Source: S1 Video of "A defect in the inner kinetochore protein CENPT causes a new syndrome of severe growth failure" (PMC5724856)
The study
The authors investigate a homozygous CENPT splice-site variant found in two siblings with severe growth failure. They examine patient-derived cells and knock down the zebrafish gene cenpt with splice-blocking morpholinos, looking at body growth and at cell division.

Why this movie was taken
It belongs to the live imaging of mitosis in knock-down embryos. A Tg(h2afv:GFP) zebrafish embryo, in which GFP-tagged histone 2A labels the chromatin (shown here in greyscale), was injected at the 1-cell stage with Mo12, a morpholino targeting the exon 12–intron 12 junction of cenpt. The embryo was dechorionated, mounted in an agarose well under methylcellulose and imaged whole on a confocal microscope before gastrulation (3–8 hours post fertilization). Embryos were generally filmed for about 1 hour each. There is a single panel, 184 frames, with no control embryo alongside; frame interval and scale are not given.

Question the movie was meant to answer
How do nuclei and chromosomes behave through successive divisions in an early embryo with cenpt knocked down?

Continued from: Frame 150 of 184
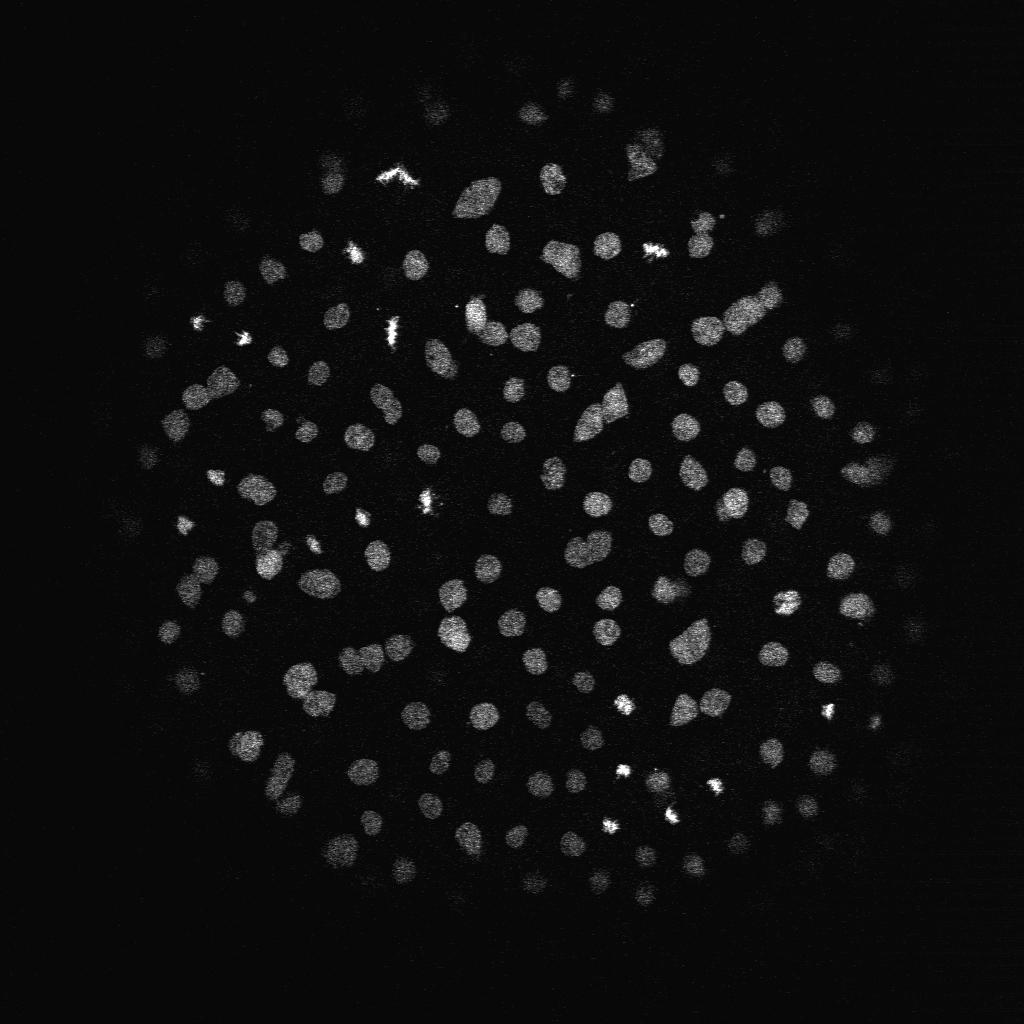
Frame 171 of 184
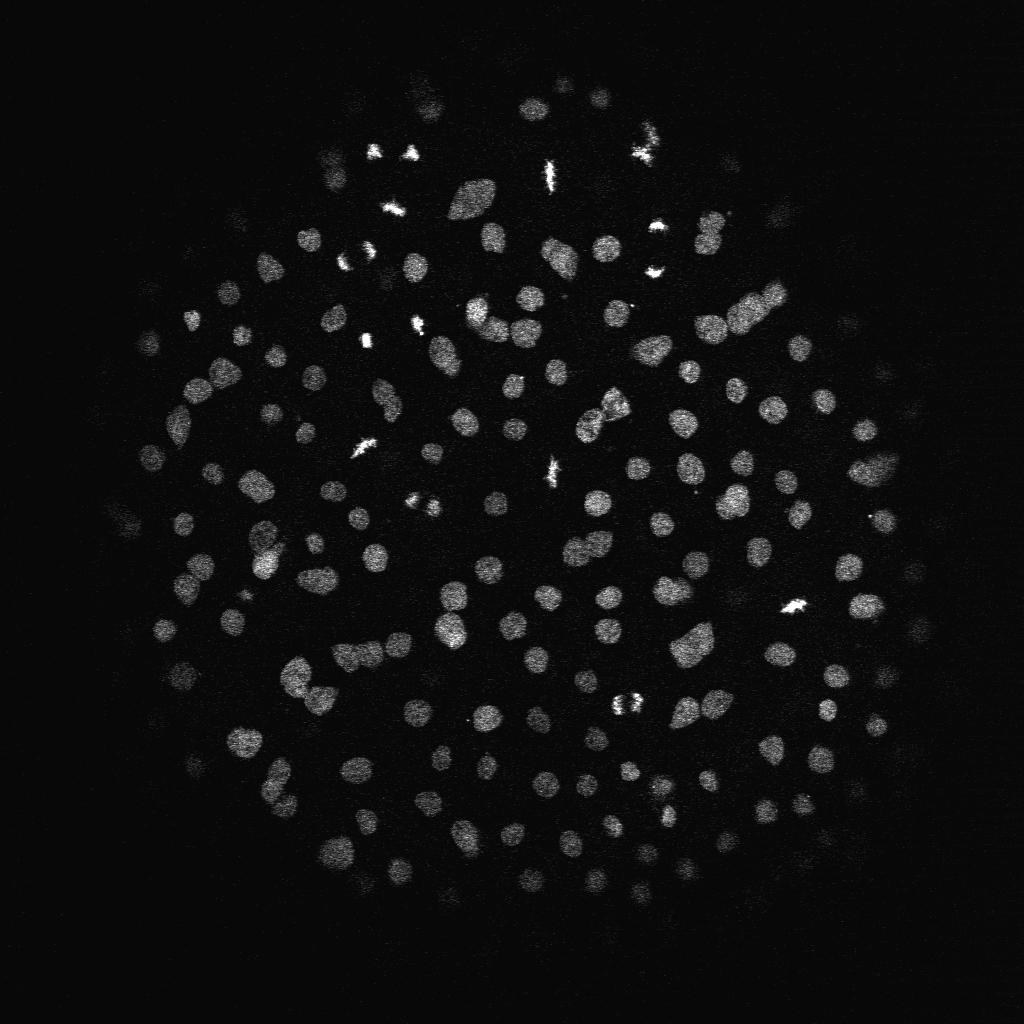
The paired nucleus at the upper margin goes through a three-way division, as its bent plate suggested. The plate broke quickly into two small chromatin masses and one larger bar, and all three have drawn apart but remain condensed. This fits a tripolar spindle, and the unequal shares probably make aneuploid daughters. Its plate opened about as long after condensing as in bipolar cells, so nothing visibly held this anaphase back. Another touching pair, at the upper right margin, condensed into one ragged, branched mass, its dimmer, probably deeper body a few frames behind, and a central pair is turning coarse in both lobes. Paired nuclei therefore keep entering mitosis as units.

Single-nucleus cells still divide in two. The upper interior plate parted early, and the old speck travelled with one of its sister sets. A left interior plate parted only now, with faint material between its sets. Two other plates, in the upper left and lower interior, have just entered anaphase; the lower sisters are still joined at their ends, as is usual at this stage. All four parted about 22–24 frames after condensing, like other cells, so the movie shows no measurable mitotic delay here. An upper right plate mottled briefly, then split cleanly.

The earlier lower and left-edge daughters have decondensed into small round nuclei, while four newer cells hold plates.

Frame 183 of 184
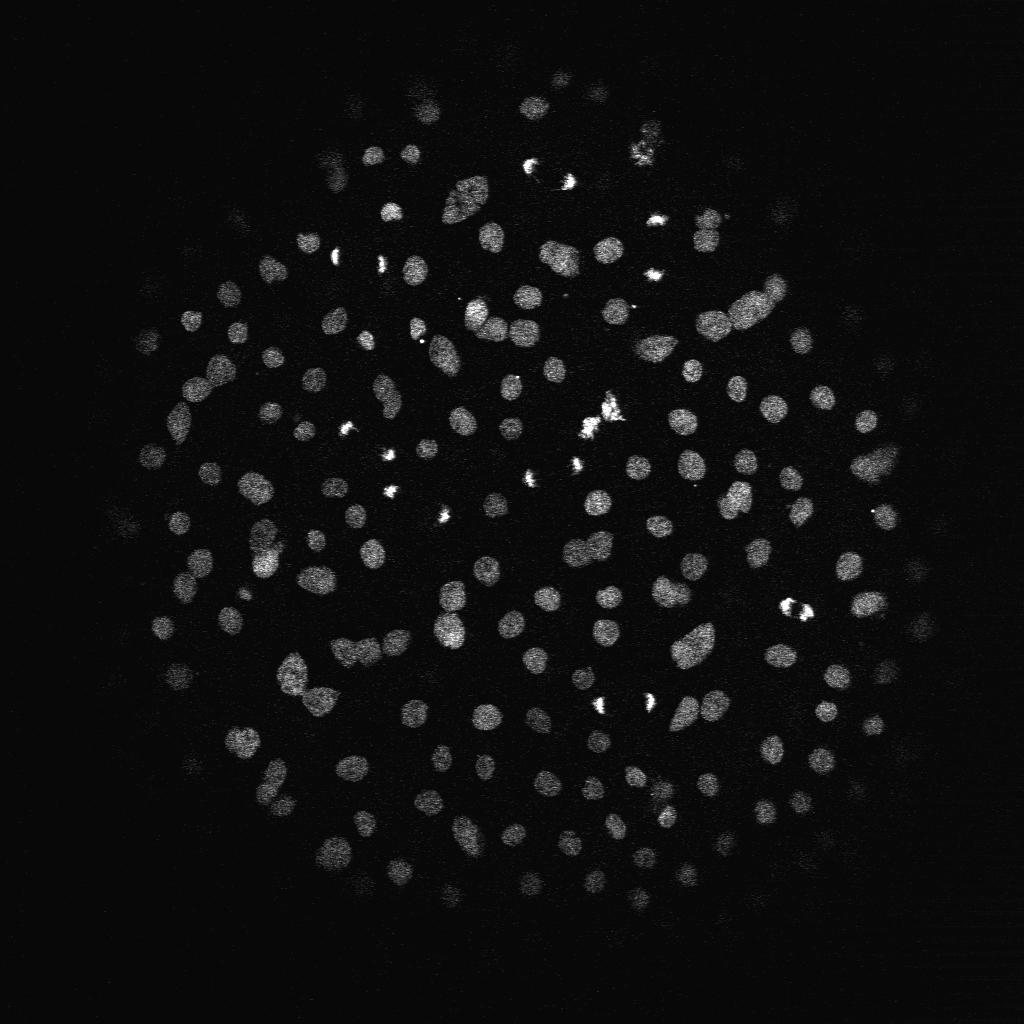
The tripolar cell now leaves mitosis: its two small sets and larger bar decondense into three unequal nuclei, so mitotic exit is not prevented by a probably aneuploid outcome. The central pair condenses in step into two ragged, touching masses, another paired nucleus entering mitosis as a unit. The upper right branched mass turns mottled and dimmer, perhaps starting to separate or losing focus. A large single nucleus nearby has grown coarse, probably in prophase.

All four cells that held plates reach anaphase about 20–25 frames after condensing, so none is arrested. One interior plate splits cleanly; another stretches a thin chromatin bridge that disappears within a few frames, and the upper one still trails strands between its sisters. The right-hand plate has only just opened. The lower sisters joined at their ends came apart.

The old bright speck now lies just outside one re-forming nucleus of the upper interior division. It was there before that cell entered mitosis, so this division did not lose it; it is probably an excluded older fragment or micronucleus, or debris. Weak kinetochores could explain the bridges and strands, while extra poles better explain the multipolar divisions; without a control, linking either to cenpt loss remains an inference.

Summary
Each cell of the blastoderm copies its chromosomes, condenses them and uses kinetochores to pull sisters into two nuclei. GFP-histone shows only the chromatin. Times are frame numbers, as the interval is not given. At frame 1 most nuclei were in interphase, many paired, lobed or oversized, with mitoses clustered near the margin. By frame 24 one paired mass had split into several unequal parts, and at frame 47 another made four masses with trailing chromatin. Both rebuilt separate nuclei. Interior cells divided in two between frames 47 and 106, some with strands. A second group entered mitosis from about frame 106; one of its divisions drew out a bridge that gave way near frame 148. A paired nucleus formed a bent plate by frame 150, split three ways by frame 171 and left mitosis as three unequal nuclei by frame 183. Single-nucleus cells that could be followed held condensed chromosomes for about 18–25 frames before anaphase, and all then separated two sets. By frame 183 another pair had condensed together.

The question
The movie answers partly. In this morpholino-injected embryo, most single nuclei still align and separate chromosomes in two, some with strands or brief bridges (frames 42, 72, 83, 147, 183). Their time from condensation to anaphase is similar from cell to cell, whether or not specks or strands are present, so no cell stands out as delayed or arrested; whether all are slower than normal cannot be judged without a control. Paired nuclei that divide often go multipolar and leave unequal, probably aneuploid nuclei (frames 24, 47, 150–183). Mitosis is therefore error-prone but not blocked. Weak kinetochores could explain strands and bridges. Multipolar division fits extra centrosomes after failed cytokinesis better, possibly a later consequence of earlier missegregation. The movie cannot show that cenpt loss causes this: there is no control, knockdown level or microtubule label, and the pairs existed before filming.

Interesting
1. Touching nuclei condense together and share a plate (frames 24, 47, 150), and a further pair condenses in step by frame 183, so they probably share cytoplasm. Confidence is fairly high for joint entry, moderate for shared cytoplasm. Membrane and centrosome labels, with control and rescued embryos, would test this.

2. Some pairs form from nuclei of different spindles. In the left interior, daughters of two divisions about 20 frames apart drift together between frames 76 and 112 and look bilobed from about frame 150. Elsewhere an upper bilobed nucleus is almond-shaped by frame 106 and coarse in one outline at frame 183, yet the central pair stays two bodies and condenses as two. Contact is clear in projection; true fusion is low to moderate confidence, since overlap in depth or rotation could mimic it. Membrane and nuclear-envelope markers in z-stacks and DNA measurement would decide.

3. A bright speck stays beside an upper interior nucleus from frame 1, moves with one sister set through its division (frames 152–164) and lies outside that daughter at frame 183. It predates this mitosis, so it is probably an excluded fragment, a micronucleus or adherent debris. Confidence is high that it is older, though it fades from focus near frame 140, and low for its identity. DNA, centromere and lamin labels would distinguish these.

